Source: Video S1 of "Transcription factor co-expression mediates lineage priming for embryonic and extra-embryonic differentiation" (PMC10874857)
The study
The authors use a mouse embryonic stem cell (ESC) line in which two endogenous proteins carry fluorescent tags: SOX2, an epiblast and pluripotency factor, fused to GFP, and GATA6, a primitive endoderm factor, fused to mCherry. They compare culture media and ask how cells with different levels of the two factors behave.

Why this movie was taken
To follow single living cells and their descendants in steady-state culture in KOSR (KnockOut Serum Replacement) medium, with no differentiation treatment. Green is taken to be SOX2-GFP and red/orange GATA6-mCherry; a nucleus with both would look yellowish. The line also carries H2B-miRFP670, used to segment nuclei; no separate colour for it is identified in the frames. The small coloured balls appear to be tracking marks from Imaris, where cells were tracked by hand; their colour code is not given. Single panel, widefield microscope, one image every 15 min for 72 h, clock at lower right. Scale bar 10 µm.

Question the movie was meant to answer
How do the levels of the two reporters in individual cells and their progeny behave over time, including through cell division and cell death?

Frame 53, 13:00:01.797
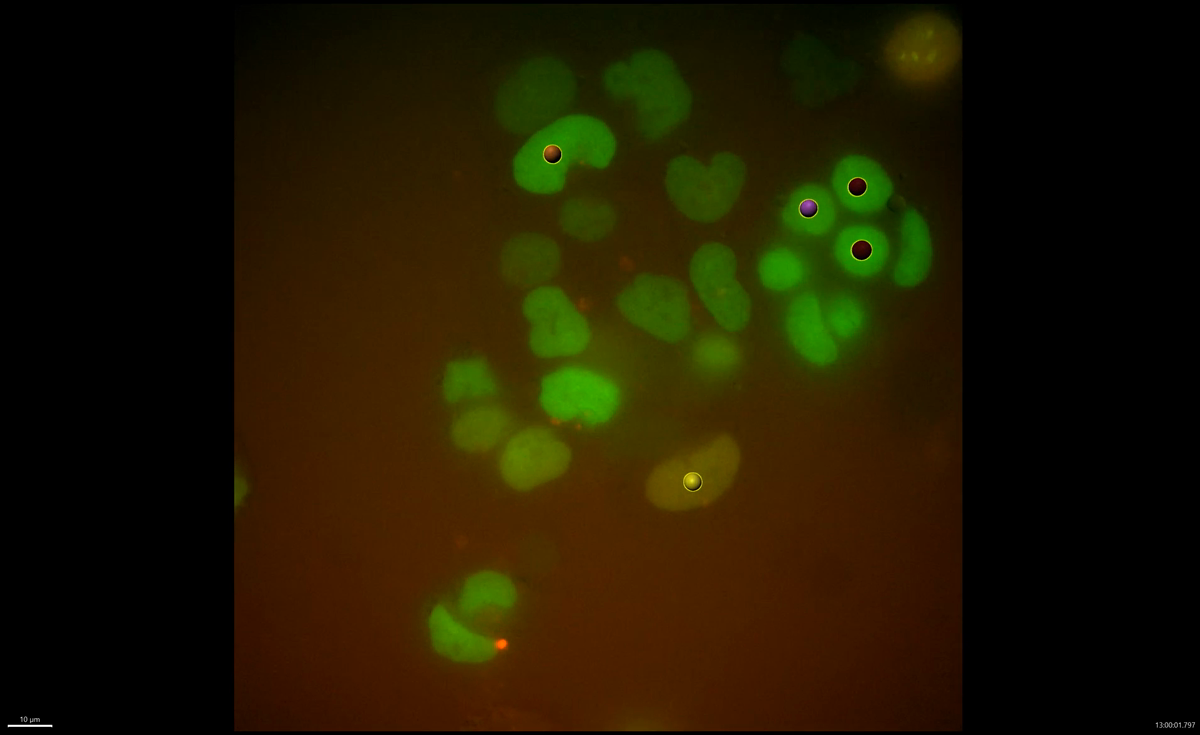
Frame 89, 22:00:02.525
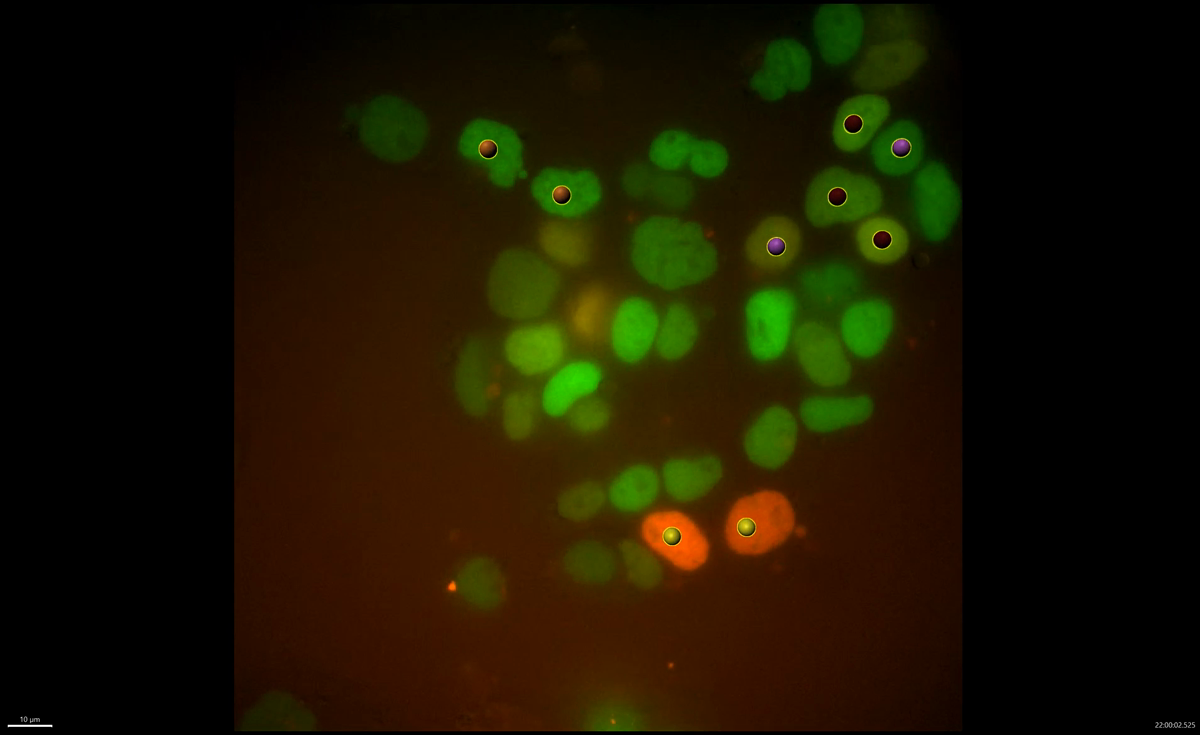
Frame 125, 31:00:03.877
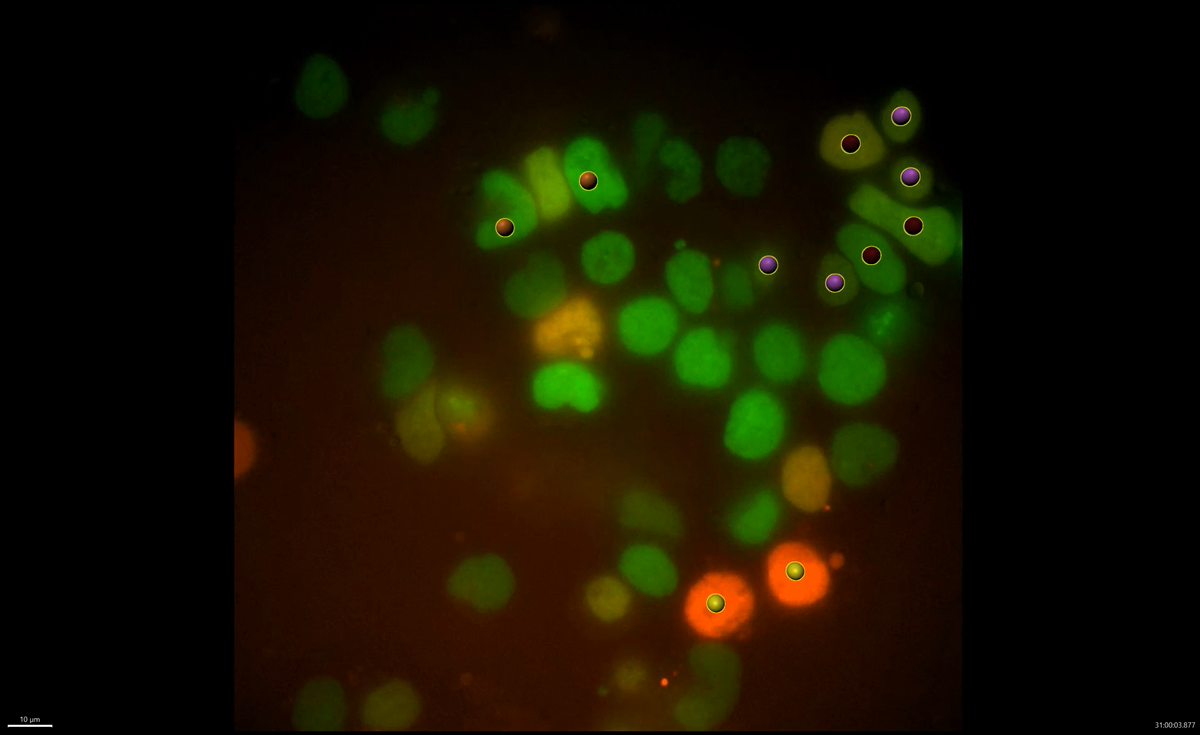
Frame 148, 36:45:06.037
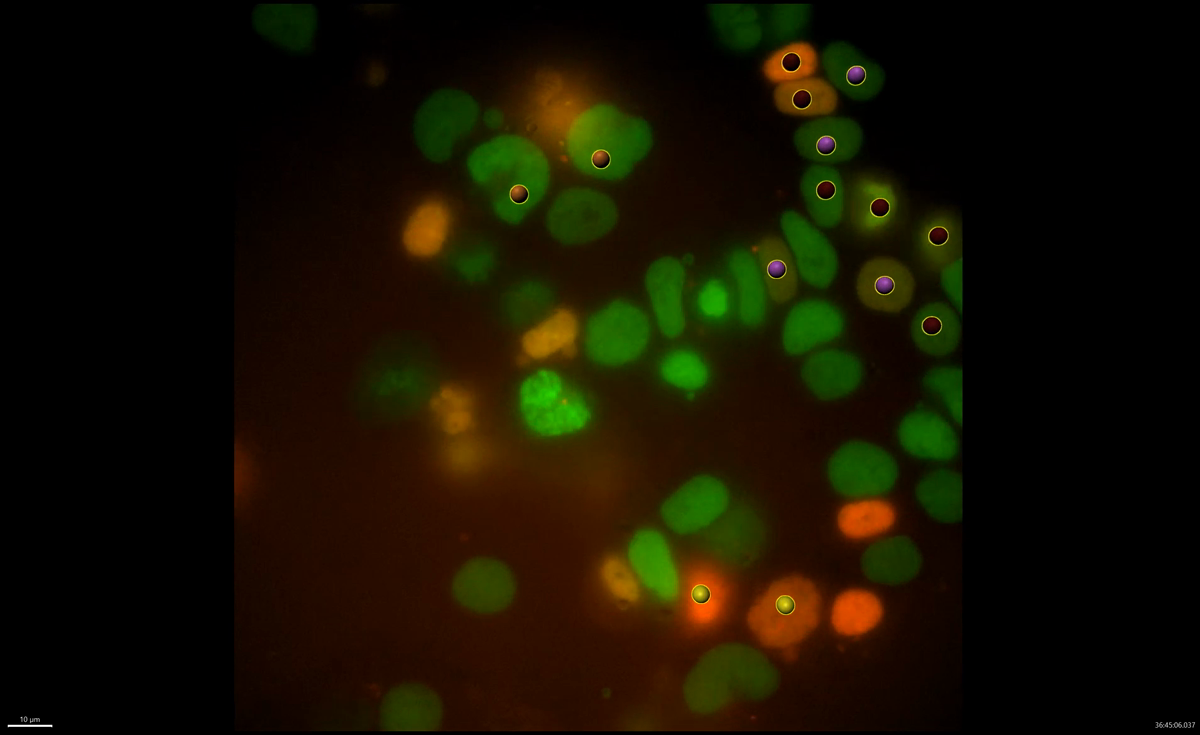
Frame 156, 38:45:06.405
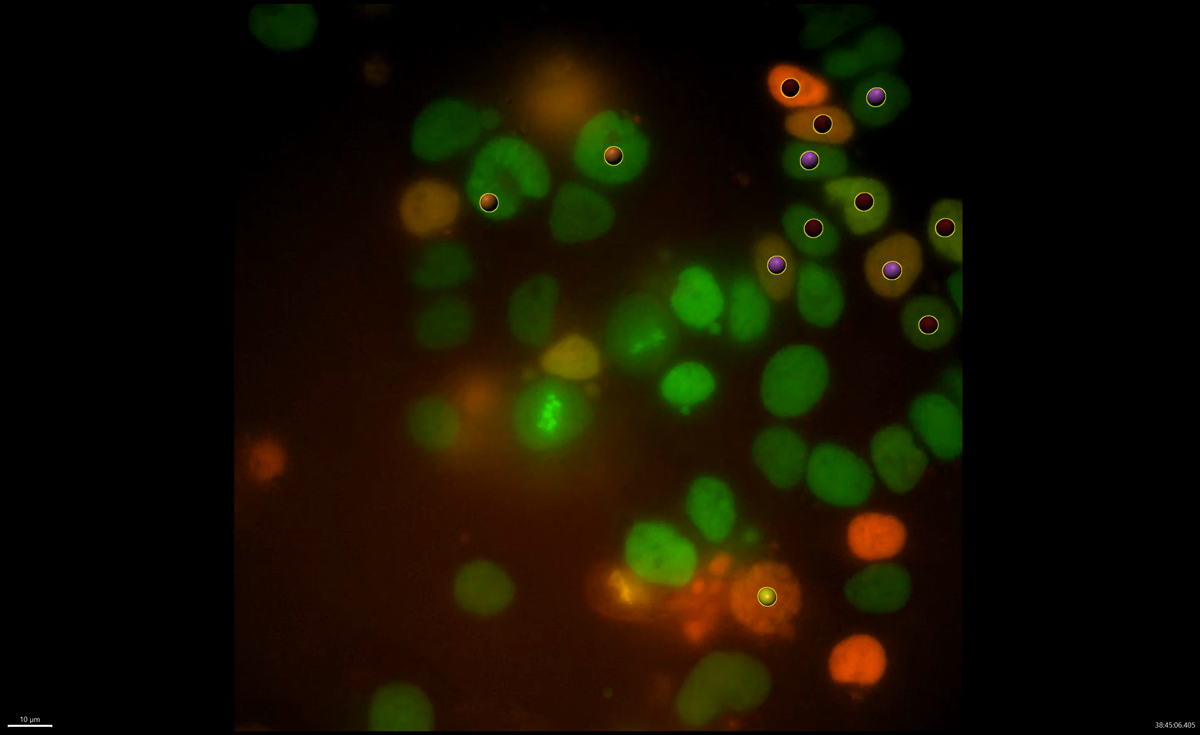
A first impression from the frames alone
SOX2 is lost abruptly around mitosis in two separate GATA6-gaining lineages. In the tracked cell SOX2 was still bright on chromosomes at 18:15, but both daughters were SOX2-poor and GATA6-high by 20:30. The untracked mixed cell repeated the sequence, entering mitosis near 34:00 with GATA6-high, SOX2-poor daughters by 34:30. One division halves total protein but should leave concentration roughly unchanged, so the fall suggests degradation or failed SOX2 re-expression at mitotic exit. Mitosis might be a window in which a pre-loaded GATA6 programme wins. Part of the apparent GATA6 jump could be re-import of dispersed protein into small nuclei. Other cells became GATA6-dominated without dividing (42:30-46:00), so mitosis would be one route rather than a requirement.

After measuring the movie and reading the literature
SOX2 fades as GATA6 rises, mitosis not required
In one movie, five stem-cell nuclei from four families that gained GATA6 lost SOX2 over hours: two losses spanned a division, one began two to three hours after a division, and two came hours away from any division, so mitosis is not required, though a bias towards it is not excluded.

Two cell families in this movie go from mixed SOX2/GATA6 to GATA6-high around a division. Is division when SOX2 disappears? The deciding test, raw intensities of all 63 tracks aligned to anaphase, cannot be run from this movie. What follows rests on four hand-picked families.

The colours mislead. Red adds about a third of its value to green, so raw green hardly changes through division. After correction the loss is real, and survives lower correction factors.

The first tracked cell fits the reader's account. SOX2 is steady until about 17.25 h, falls through prophase and a long mitosis, and is low in both daughters by 20.5 h. The fall exceeds halving, though frames 76-81 are out of focus and one daughter briefly rebounds. GATA6 more than triples meanwhile, starting before envelope breakdown.

The second cell does not. SOX2 falls from 81 to 32 in the six hours before envelope breakdown, is 28-29 in daughters at 34:30, and reaches 2-3 by 38.75 h, with no step at division. This is what the reader said would refute the idea.

Three further nuclei lose SOX2 in interphase: one mixed nucleus over about five hours, and two sisters hours apart. Two of these losses are hours from any division seen; the third begins two to three hours after birth, and the sisters' mother had already lost about a third across her division. Of four control divisions, two SOX2-high ones dip slightly and two mixed ones keep or regain SOX2, one after a dip from 66 to 38.

So mitosis is not required. SOX2 usually falls as GATA6 climbs, but one mixed cell reached GATA6 as high and returned to SOX2, so level alone does not decide. Loss beyond dilution is seen; stopped synthesis or degradation is untested.

The source paper reports these transitions and plots four trees in Fig S4A. One tree matches the first cell by its division at 19.6 h and two deaths, and is scored double-positive throughout, so its daughters look SOX2-poor on screen yet passed the authors' threshold. By eye, about four of five GATA6 switches there begin within four hours after a division, which favours a cell-cycle bias; one is well within a cycle. No intensity time course was found. The nearest opened independent work links endoderm priming to cell cycle with a different reporter; SOX2 levels in G1 or at M-G1 matter for other fates. What remains new is a SOX2 time course in four families.

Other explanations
1) Mitosis or early G1 as a favoured, not obligatory, window (about 20%). For: first cell's timing; upper sister's onset 2-3 h after birth; transient dips at two DP divisions; and in Fig S4A, by eye, about 4 of 5 DP-to-GATA6 switch events begin within about 4 h after a division. Against: pre-mitotic fall in the second cell, two nuclei losing SOX2 hours from a division, one S4A switch deep within a cycle, and DP divisions that recover.
2) Display artefact (10%). For: red bleeds into green, red clips, black levels drift, exposure flashes (frames 16, 225), defocus at frames 76-81. In flash frames green rose by only about half of what additive mixing predicts; a constant green offset explains this but was not proved. Against: the fall survives k = 0.29 in the first cell and 0.31 in the others, and high S with high red exists elsewhere.
3) Dilution by division: excluded as sole cause.
4) Pre-death decline: both first-cell daughters die at about 39 and 41 h, some 18 h after the loss; the second cell's upper daughter was intact at about 45 h. Unlikely in general.

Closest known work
Nearest opened for this experiment: PMC10874857 (source, passages): same cells and DP-to-GATA6 transitions, as states, not SOX2 kinetics. Nearest opened independent paper: PMC9417417 (passages): time-lapse of an Hhex reporter, endoderm priming and cell-cycle length, mother-daughter state transitions; no SOX2 protein loss at mitosis in the passages read. PMC6759502 (passages): endogenous SOX2/OCT4 levels in G1 affect neuroectoderm and mesendoderm fate, not GATA6. PMC9157305 (review, passages): SOX2 on mitotic chromosomes; forced SOX2 removal at M-G1 affects fate. PMC4495396 (search abstract only): GATA6 induction drives ESCs to endoderm stem cells. PMC12820075 (search abstract only): GATA6 silences pluripotency enhancers. Left as new: only the time course of SOX2 loss in spontaneous GATA6 gain, from 4 families.

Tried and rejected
Reading raw green directly suggested no SOX2 loss; rejected because red bleeds into green. Blue-channel ring tracking of the marker balls failed; template tracking worked. Red-threshold segmentation merged the second cell with a neighbour; replaced by hand-placed discs. Integrated green after envelope breakdown is unreliable because of defocus. No repeated frames. Six literature searches gave no title or abstract describing SOX2 loss timed to mitosis in GATA6-gaining ESCs.

